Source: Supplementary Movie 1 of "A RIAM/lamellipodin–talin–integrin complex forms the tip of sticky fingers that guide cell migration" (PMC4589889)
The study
The authors use split-Venus fluorescence complementation (BiFC) in living cultured cells to ask where the adaptor protein RIAM comes together with integrins, adhesion receptors in the cell membrane, and how this relates to cell protrusion. One half of Venus is fused to RIAM, the other to the cytoplasmic tail of the integrin αIIb subunit; fluorescence appears when the two halves are brought close enough to refold. The design assumes that the protein talin bridges RIAM and integrin.

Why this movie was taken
It is part of the basic description of the BiFC signal in live cells. U2-OS cells express VN-RIAM, integrin αIIb-VCβ3 and mCherry-LifeAct, and were plated on fibrinogen for 2 h. BiFC is green; LifeAct, marking filamentous actin, is red. Imaging is TIRF, which shows only what lies close to the coverslip, so parts that lift off can fade from view. Left: overview, with a white box at the cell edge. Right: the boxed region enlarged as LifeAct (grey), BiFC (grey) and overlay. Frames are 5 s apart; 12 frames. Scale bar 5 µm.

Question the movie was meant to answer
Where is the BiFC signal relative to actin filaments at the cell edge, and how do the two change over time?

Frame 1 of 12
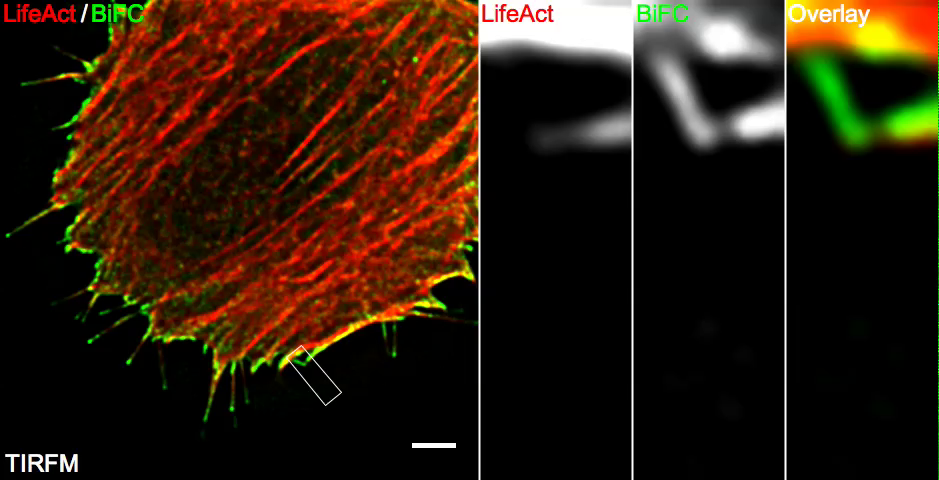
This U2-OS cell has spread on fibrinogen, the ligand for the αIIbβ3 integrin it has been made to express, and it holds its edge out with bundled actin. From other work, RIAM binds active Rap1 at the membrane and recruits talin, whose head switches integrins to a high-affinity state; RIAM also binds Ena/VASP proteins, which promote filament elongation. RIAM and integrin brought together at a protrusion could therefore couple adhesion to actin growth. BiFC reports where the two Venus halves have met, but refolded Venus is generally very stable, so the signal marks complexes that may have formed earlier and travelled.

LifeAct shows long stress fibres crossing the cell body, while BiFC is concentrated at the margin and along thin, filopodium-like projections, often strongest toward their tips, with only weak puncta beneath the cell. In the boxed region, one slender process leaves the actin-rich edge carrying clear BiFC but almost no detectable LifeAct, and it meets a second segment that contains both. The complex thus already occupies protrusions where actin is sparse, or too dim to show beside the saturated cortex. Whether it leads actin outward, or remains where actin has withdrawn, needs the later frames.

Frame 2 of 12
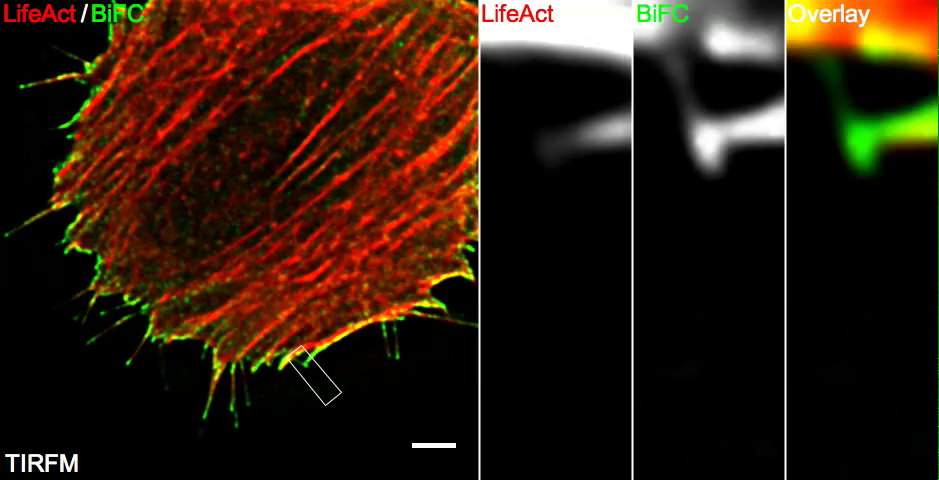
The complexes of RIAM and integrin have gathered at one spot on the edge of this protrusion, which is starting to bulge outward. Within 5 s BiFC brightens where the two segments meet, fills the gap between them and extends as a small knob a few tenths of a micrometre away from the cell, while the process linking it to the cortex fades. Venus needs minutes to refold and mature, so the gain cannot be new complexes fluorescing. Probably existing ones moved along the membrane into the knob, perhaps from the fading process, or the membrane there came closer to the coverslip as the process lifted out of the TIRF field.

LifeAct stays strongest in the adjoining segment and reaches the knob only as a faint end, so BiFC is enriched where filamentous actin is sparse. That fits a site being prepared for protrusion, but one step does not show that the complex precedes actin. Elsewhere, stress fibres and other filopodia are largely unchanged.

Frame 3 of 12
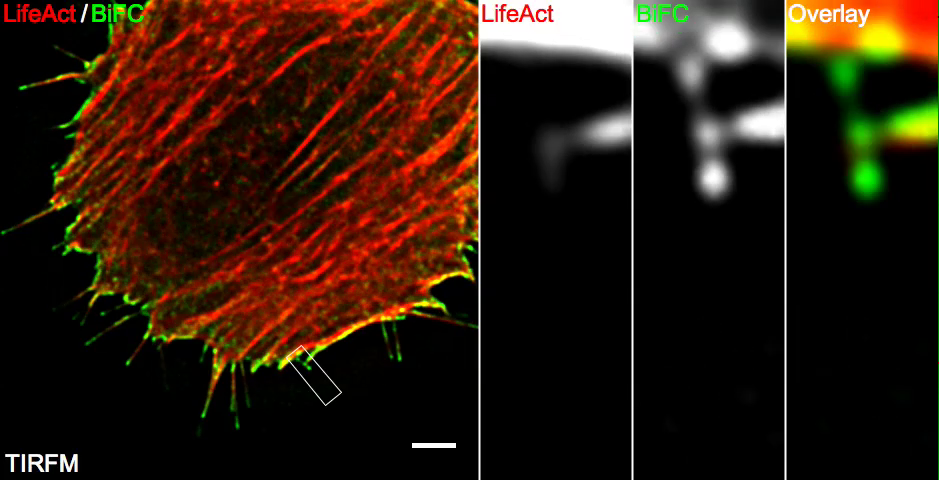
The knob is growing into a filopodium, and the RIAM-integrin complexes travel at its tip. The end advances about 0.3-0.4 µm in 5 s, roughly 4 µm/min, a plausible speed for filopodial actin polymerisation. BiFC condenses into a bright spot at the end while the junction behind it dims, so existing complexes probably moved forward with the tip membrane.

Actin now extends into the new shaft: faint LifeAct bends from the older segment toward the tip but weakens where BiFC peaks. Filaments therefore follow closely, and a few too dim to detect may already reach the tip. RIAM's Ena/VASP partners could be promoting elongation there, though neither they nor integrin activation is visible.

The process linking the knob to the cortex has brightened again as a bead near the cell edge, which weakens my earlier suggestion that it drained into the knob; complexes may shuttle along it, or its height above the coverslip may fluctuate.

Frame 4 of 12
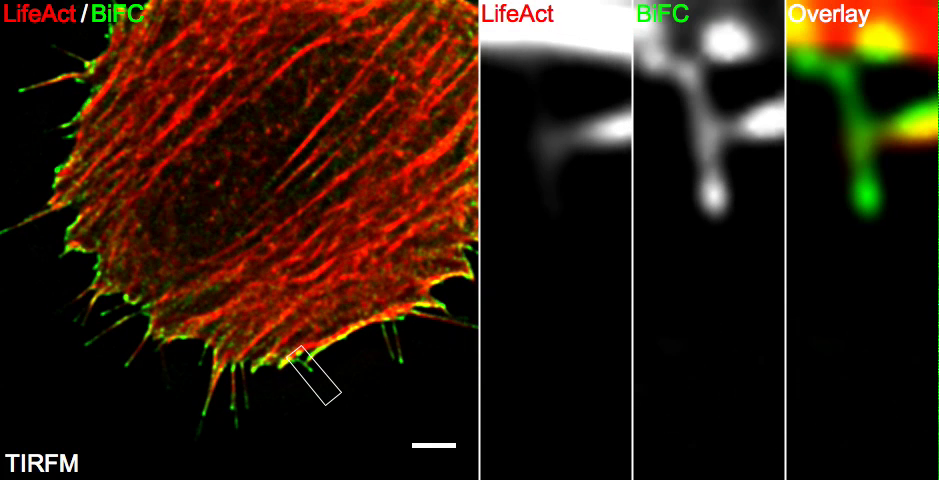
The filopodium keeps elongating, with the RIAM-integrin complexes still concentrated at its advancing end. The BiFC spot moves outward about 0.25 µm in 5 s, roughly 3 µm/min, a little slower than the last step. It stays bright and stretches slightly along the axis, which fits existing complexes riding with the tip membrane.

Behind it, the separate BiFC beads have merged into a more even shaft that runs almost straight from the cell edge to the tip. Complexes probably spread along the membrane, or the whole shaft now lies more evenly against the coverslip.

Actin also occupies more of this axis: LifeAct tapers dimly to about the level of the tip, and a thin trace now appears in the link to the cortex. The filopodium may therefore be gaining a root in the cortex as well as in the older segment. LifeAct in the new shaft is nevertheless weaker than before, so a few filaments are more likely than a thick bundle. BiFC enrichment at the tip therefore does not mean actin is absent there.

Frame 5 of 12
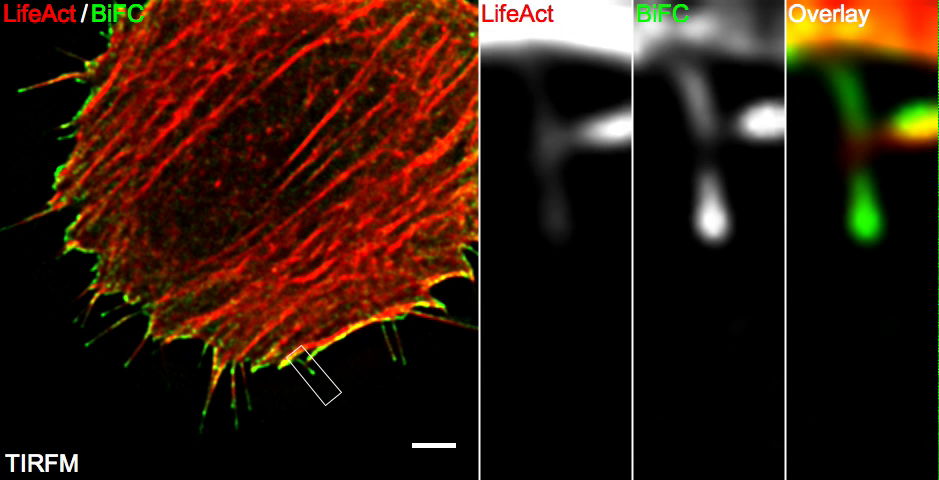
The filopodium advances again while its RIAM-integrin complexes separate into two pools. The tip moves about 0.35 µm in 5 s, roughly 4 µm/min, so the slower previous step was not the start of a stall. BiFC brightens into a teardrop with its tail toward the cell, while the shaft at the junction loses almost all its signal. Complexes there probably moved forward with the tip, and others remain in the link to the cortex.

LifeAct persists across this BiFC gap, so the shaft is still continuous, and lifting out of the TIRF field is an unlikely cause. The even BiFC along the shaft in the last frame was therefore a passing state.

Actin keeps pace: weak LifeAct reaches about as far as the BiFC tip and is slightly clearer there than before. Filaments probably polymerise right behind the tip membrane, where the complexes could help organise growth, but at this time resolution neither visibly leads.

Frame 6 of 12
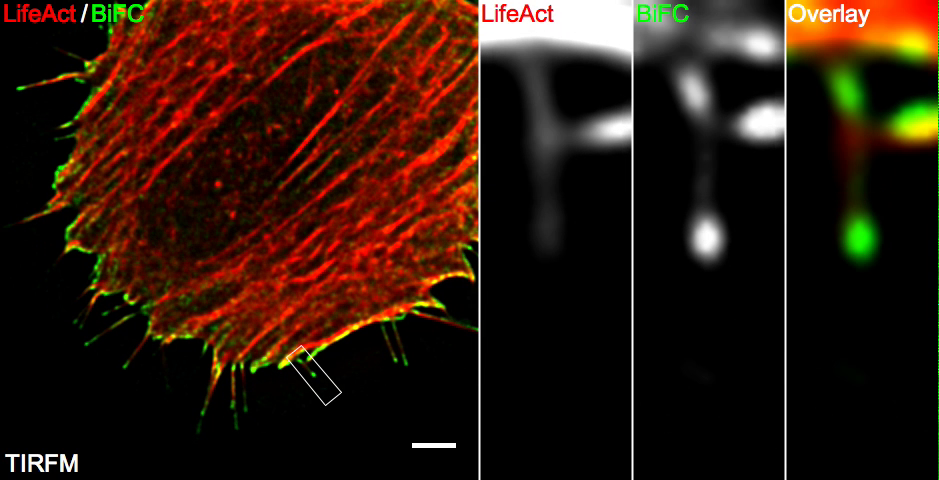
The filopodium is acquiring a more substantial actin core while the RIAM-integrin complexes gather more tightly at its tip. The end advances about 0.25 µm in 5 s, roughly 3 µm/min, within the range of earlier steps. The BiFC teardrop has rounded up, leaving only a faint strand behind it, so its trailing complexes probably caught up with the tip membrane.

LifeAct now runs continuously from the cortex through the junction to about the level of the tip, and it has strengthened most in the link to the cortex. This supports the cortical root suggested earlier: filaments have probably been added or bundled there, although the shaft settling closer to the coverslip could contribute.

The second BiFC pool condenses into a brighter bead in that same link, now overlapping detectable actin. Complexes there may be clustering or drifting back toward the cell. Actin thus fills the shaft without a matching rise in BiFC along it, so the BiFC pattern does not simply follow filament abundance.

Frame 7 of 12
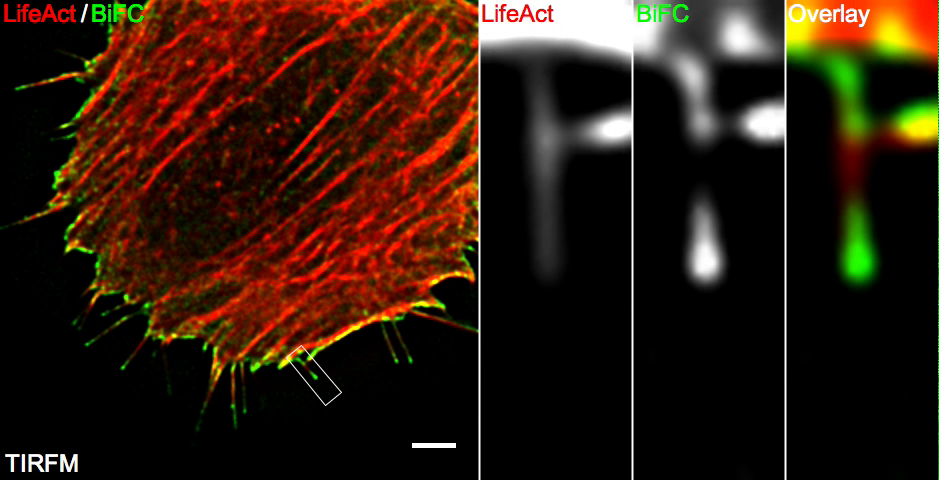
The filopodium fills with more actin as it extends, while the RIAM-integrin complexes remain in separate tip and basal pools. The tip advances about 0.3 µm in 5 s, roughly 4 µm/min, so growth has stayed at about 3-4 µm/min since the knob became a filopodium. LifeAct beyond the junction roughly doubles, becomes more even and reaches almost the same point as BiFC, as expected if filaments are added to the shaft and keep elongating just behind the tip membrane.

The BiFC spot has a tail again, and the faint strand behind it has gone. Complexes from that strand may have moved outward but lagged the leading membrane. However, BiFC brightens by about a sixth across the rest of the cell in this frame, with little change in LifeAct, so part of the brighter tail may come from illumination or focus.

The pool near the cell now spans from the cortex to the junction, where a second bead appears, so simple drift back toward the cell is unlikely. Between the two pools actin is continuous but BiFC is undetectable even though the cell as a whole is brighter, which again shows that filaments alone do not determine where the complexes reside.

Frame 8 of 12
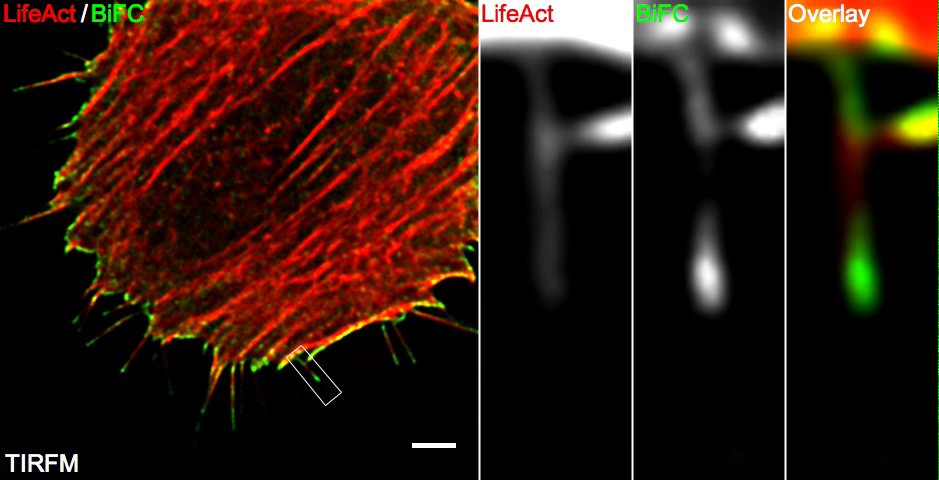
The filopodium makes one of its longest steps, and the RIAM-integrin complexes at its end stretch out along the axis. The leading edge of the BiFC signal advances about 0.4 µm in 5 s, roughly 5 µm/min, but its brightest part moves only about 0.2 µm. The teardrop has become a more slender streak, so part of the pool keeps up with the tip membrane while the rest probably trails, spreading the complexes over more membrane. Its slight dimming says little about loss, because BiFC falls by about a fifth over the rest of the cell in the same interval while LifeAct does not.

LifeAct extends outward by a similar amount and still ends at or just short of the BiFC front. Filaments are therefore still growing close behind the membrane, without clear thickening of the core.

Near the cell, the BiFC beads fade by nearly half into a dimmer, more even strand, and LifeAct in the same link falls by about a third. A shared loss suggests that the link has partly lifted away from the coverslip, or lost some of its filaments, and this may account for much of the BiFC fading. Some complexes may also have dispersed, since a BiFC patch in the adjacent cortex brightens and a faint tail enters the gap beyond the junction, but neither route can be traced.

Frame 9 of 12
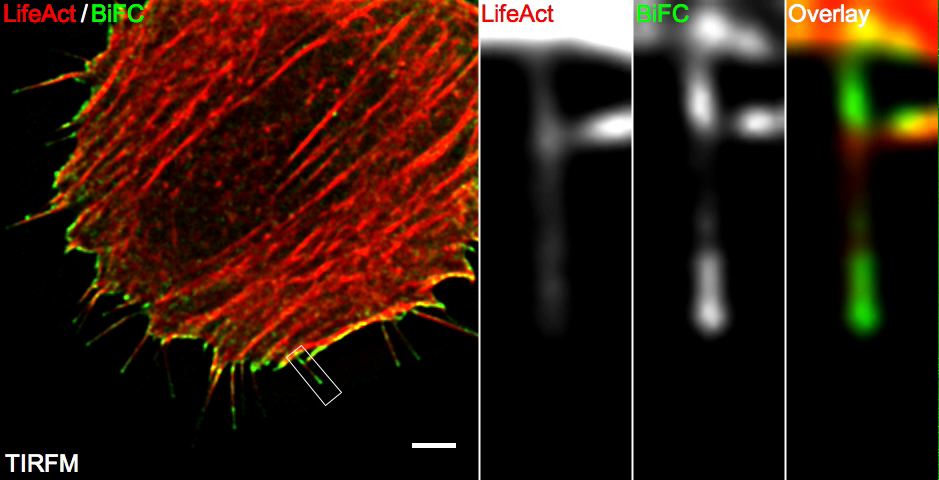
The filopodium keeps growing, and its RIAM-integrin complexes have shifted so that they are densest near the very tip again. The end advances about 0.3 µm in 5 s, roughly 4 µm/min, but the BiFC peak moves farther, about 0.5 µm, which makes up for its lag in the last step. Behind it the signal forms a dimmer column with a faint bead farther back, so some complexes have probably gathered at the tip membrane while others were left along the shaft. LifeAct extends with the tip and ends at nearly the same level, still thin and weak.

Near the cell, BiFC condenses again into a bright bead just on the cell side of the junction, rising about two and a half times, while LifeAct in the link rises by about a quarter. The link has therefore probably settled back toward the coverslip, and the larger BiFC gain suggests that complexes also gathered there. BiFC in the neighbouring segment dims at the same time, so they may have come from there or from the cortex, but their route is not resolved.

A second site becomes active on the next stretch of cell edge, just outside the enlarged region. An indentation opens between two actin-rich points, and one of them puts out a short finger rich in BiFC with little LifeAct, the same composition as the process that preceded this filopodium.

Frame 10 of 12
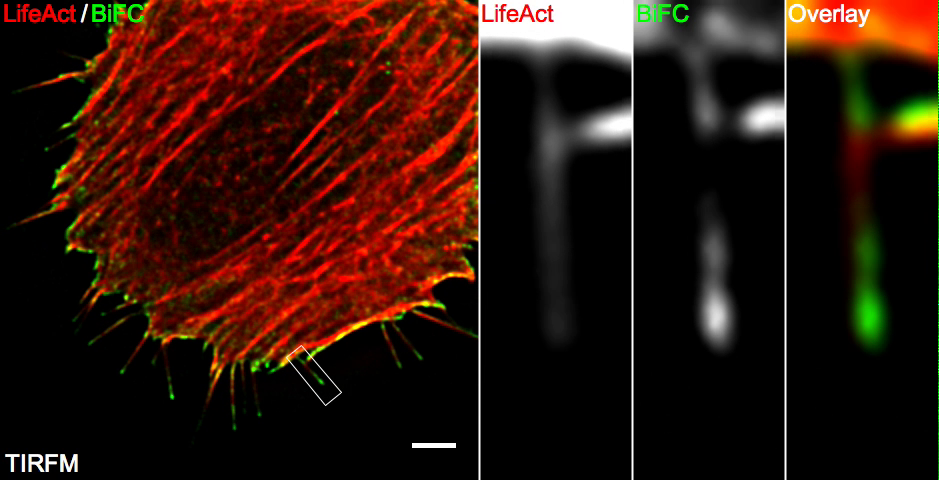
The filopodium extends more slowly, with its RIAM-integrin complexes still densest near the tip but now grouped into two clusters. The BiFC front advances about 0.2 µm in 5 s, between 2 and 3 µm/min and the smallest step since the knob became a filopodium, while its peak moves less than 0.1 µm. The peak's large jump in the last frame was therefore probably redistribution within the pool, not steady transport. Behind it, the former column narrows to leave a separate bead, as if complexes cluster along the shaft membrane.

LifeAct follows to nearly the same level and is more even along the shaft, so filaments still grow close behind the membrane.

BiFC vanishes just beyond the junction although actin continues through it; BiFC is also about a fifth weaker over the rest of the cell, so faint complexes there could drop below detection. On the cell side the bright bead loses almost two thirds of its BiFC and the link loses about 40% of its LifeAct, so the link has probably moved away from the coverslip again. BiFC in the neighbouring segment brightens slightly against this general fall, which leaves room for some exchange between the two branches, but no transfer is resolved.

On the adjacent stretch of edge, the BiFC-rich finger lengthens along the mouth of the indentation, still with little LifeAct.

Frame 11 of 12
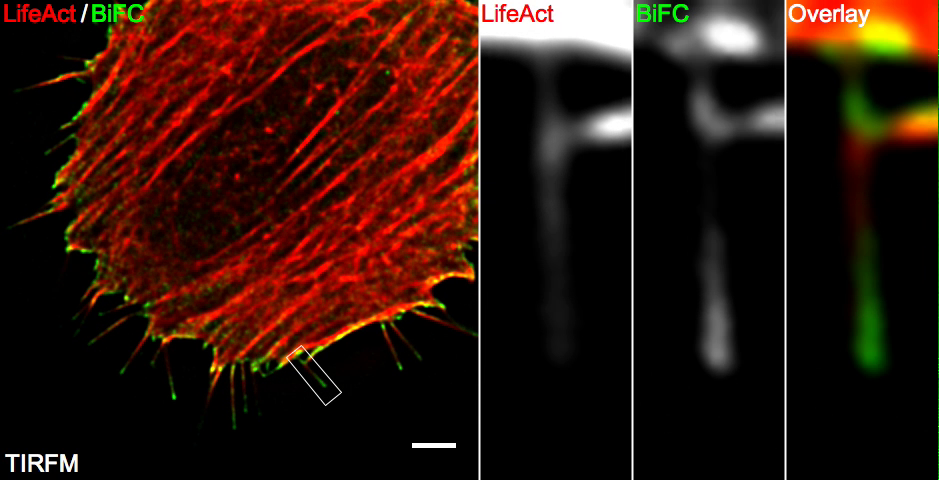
The filopodium picks up speed again while the RIAM-integrin complexes near its end spread into a dimmer streak. The BiFC front advances about 0.3 µm in 5 s, roughly 4 µm/min, and the two clusters of the last frame merge, with the peak still close to the tip. That grouping was therefore brief. Spreading over more membrane would conserve the total, but the summed BiFC of the outer part falls by about 30%, far more than the few per cent lost over the rest of the cell. LifeAct in the outer third of the shaft falls by a similar fraction, so the end has probably also lifted slightly from the coverslip.

LifeAct advances somewhat less, about 0.2 µm, and fades just short of the BiFC front. Filaments still follow closely, and so small a lag in such weak signal does not show the complexes leading.

A very faint BiFC thread now crosses the gap beyond the junction, so that stretch is not devoid of complexes. On the cell side, BiFC joins the link to the neighbouring segment, which dims as a cortical patch brightens sharply. LifeAct in the link barely changes, which favours complexes redistributing among these sites, although no route is resolved.

On the adjacent edge, the BiFC-rich finger now forms an arch that spans the indentation, with a small bright bead at its outermost point, much as complexes gathered at the bend where this filopodium began.

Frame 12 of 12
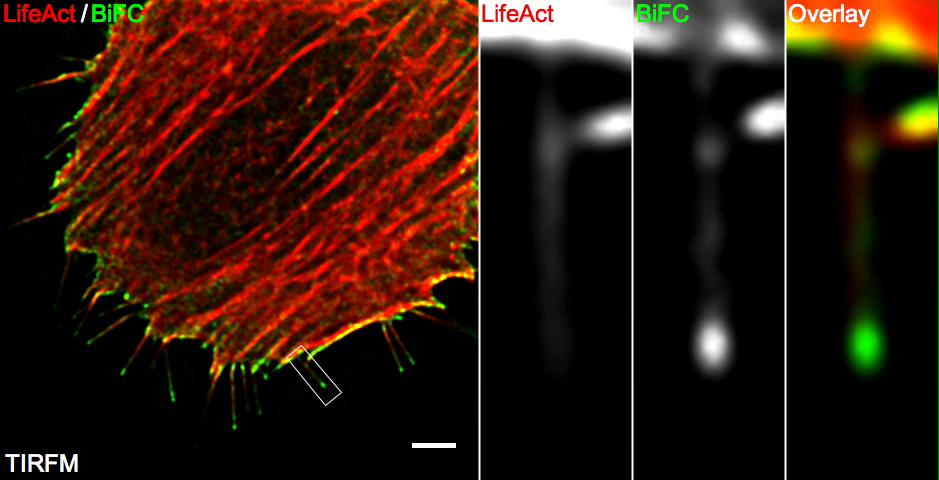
The filopodium slows at its tip, where its RIAM-integrin complexes appear as a compact spot again. The BiFC front advances less than 0.1 µm in 5 s, the smallest step since the knob began to elongate, although one interval cannot show that growth has stopped. The streak becomes bright and compact, but BiFC rises by about 40% over the rest of the cell too, and other filopodial tips sharpen, while LifeAct does not rise. Better focus or illumination therefore explains much of the brightening. Only the change of shape suggests that trailing complexes caught up with a pausing tip.

LifeAct advances about 0.2 µm and now reaches the BiFC front, so the lag in the last frame was brief. A faint BiFC strand through the former gap and a bead at the junction become visible, perhaps only because the whole cell is brighter. The link to the cortex runs the other way: it loses most of its BiFC and about 40% of its LifeAct, so it has probably lifted or thinned.

On the adjacent edge, the bead on the arch swells into a bright BiFC knob with weak LifeAct, repeating the step that preceded this filopodium's growth.

Overall, the complexes stay enriched at the tip during growth, with sparse actin extending close behind; the movie does not show that they drive it.

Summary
This U2-OS cell extends a new filopodium that carries RIAM-integrin complexes at its tip and fills with actin behind them. From other work, RIAM can link Rap1 and talin-dependent integrin activation to Ena/VASP-dependent actin elongation; none of these steps is imaged here. At 0 s, a slender process beside the cortex has strong BiFC but no detectable LifeAct. At 5 s, BiFC gathers into a knob where this process meets an actin-containing segment, and from 10 s the knob elongates. The tip advances at 2.4-4.6 µm/min, on average 3.7, until 50 s, close to the 67 nm/s reported for myosin-X-rich filopodia in other cells (PMC6689027), then slows at 55 s after almost 3 µm of growth. LifeAct enters the shaft by 10 s, reaches close to the tip by 15-20 s and runs continuously from the cortex by 25-30 s. The tip BiFC alternates between a compact spot and a streak. Complementation of GFP-family fragments is slow and effectively irreversible (PMC6597557), so fast changes probably reflect movement of existing complexes or changes in detection. The second is substantial: BiFC over the rest of the cell falls by half by 50 s, probably mainly by bleaching, but jumps up at 30 s and 55 s, which bleaching cannot do, while LifeAct stays nearly steady.

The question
The movie answers the question partly. BiFC is clearly enriched at the cell margin and at filopodial tips, whereas LifeAct dominates stress fibres, cortex and shafts (frames 1, 4, 7, 9 and 12). During growth the tip signal advances with the filopodium, and faint actin ends 0.03-0.16 µm behind it (frames 3-12), too close for light microscopy to say which leads. BiFC-rich membrane with little visible actin precedes the outgrowth (frames 1-2). A similar BiFC-rich, LifeAct-poor process forms an arch and then a knob on the adjacent edge (frames 9-12), but the movie ends before it elongates. Weak filaments could be undetected beside the saturated cortex. The movie therefore shows BiFC at the site before actin is detectable, but not that the complexes start or drive protrusion. It follows one outgrowth closely, with neither a control BiFC pair nor a perturbation.

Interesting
First, the root of the filopodium changes composition: BiFC-rich without visible actin at 0 s, it gains LifeAct up to 25 s, then loses about three quarters of it by 55 s, when BiFC is also nearly gone. In several steps the two labels rise or fall together there, so height above the coverslip contributes. I am sure of the early gain, less of its meaning. A membrane marker with a more sensitive actin label would test it.

Second, BiFC splits into tip and basal pools with actin continuous between them, clearest at 30 s. In other U2-OS filopodia, RIAM alone is spread evenly along the shaft (PMC10022686), whereas active integrin concentrates at the tip without needing the myosin-X FERM domain for transport (PMC8456781). Tip enrichment here may therefore reflect where the two are joined or held, more than motor delivery. The split is clear; its cause is a guess. Photoconverting one pool would test exchange.

Third, other filopodia already present at 0 s also have BiFC-bright tips, so tip enrichment probably does not require new outgrowth. Companion movies show talin overlapping BiFC at a growing tip, and BiFC-bright projections with the αIIbβ3(D119A) mutant, described as lacking ligand engagement, so ligand binding is probably not needed either. I am fairly sure of the enrichment. Relating tip BiFC to speed across many filopodia, with talin-binding-deficient RIAM and a reversible reporter, would test its role.

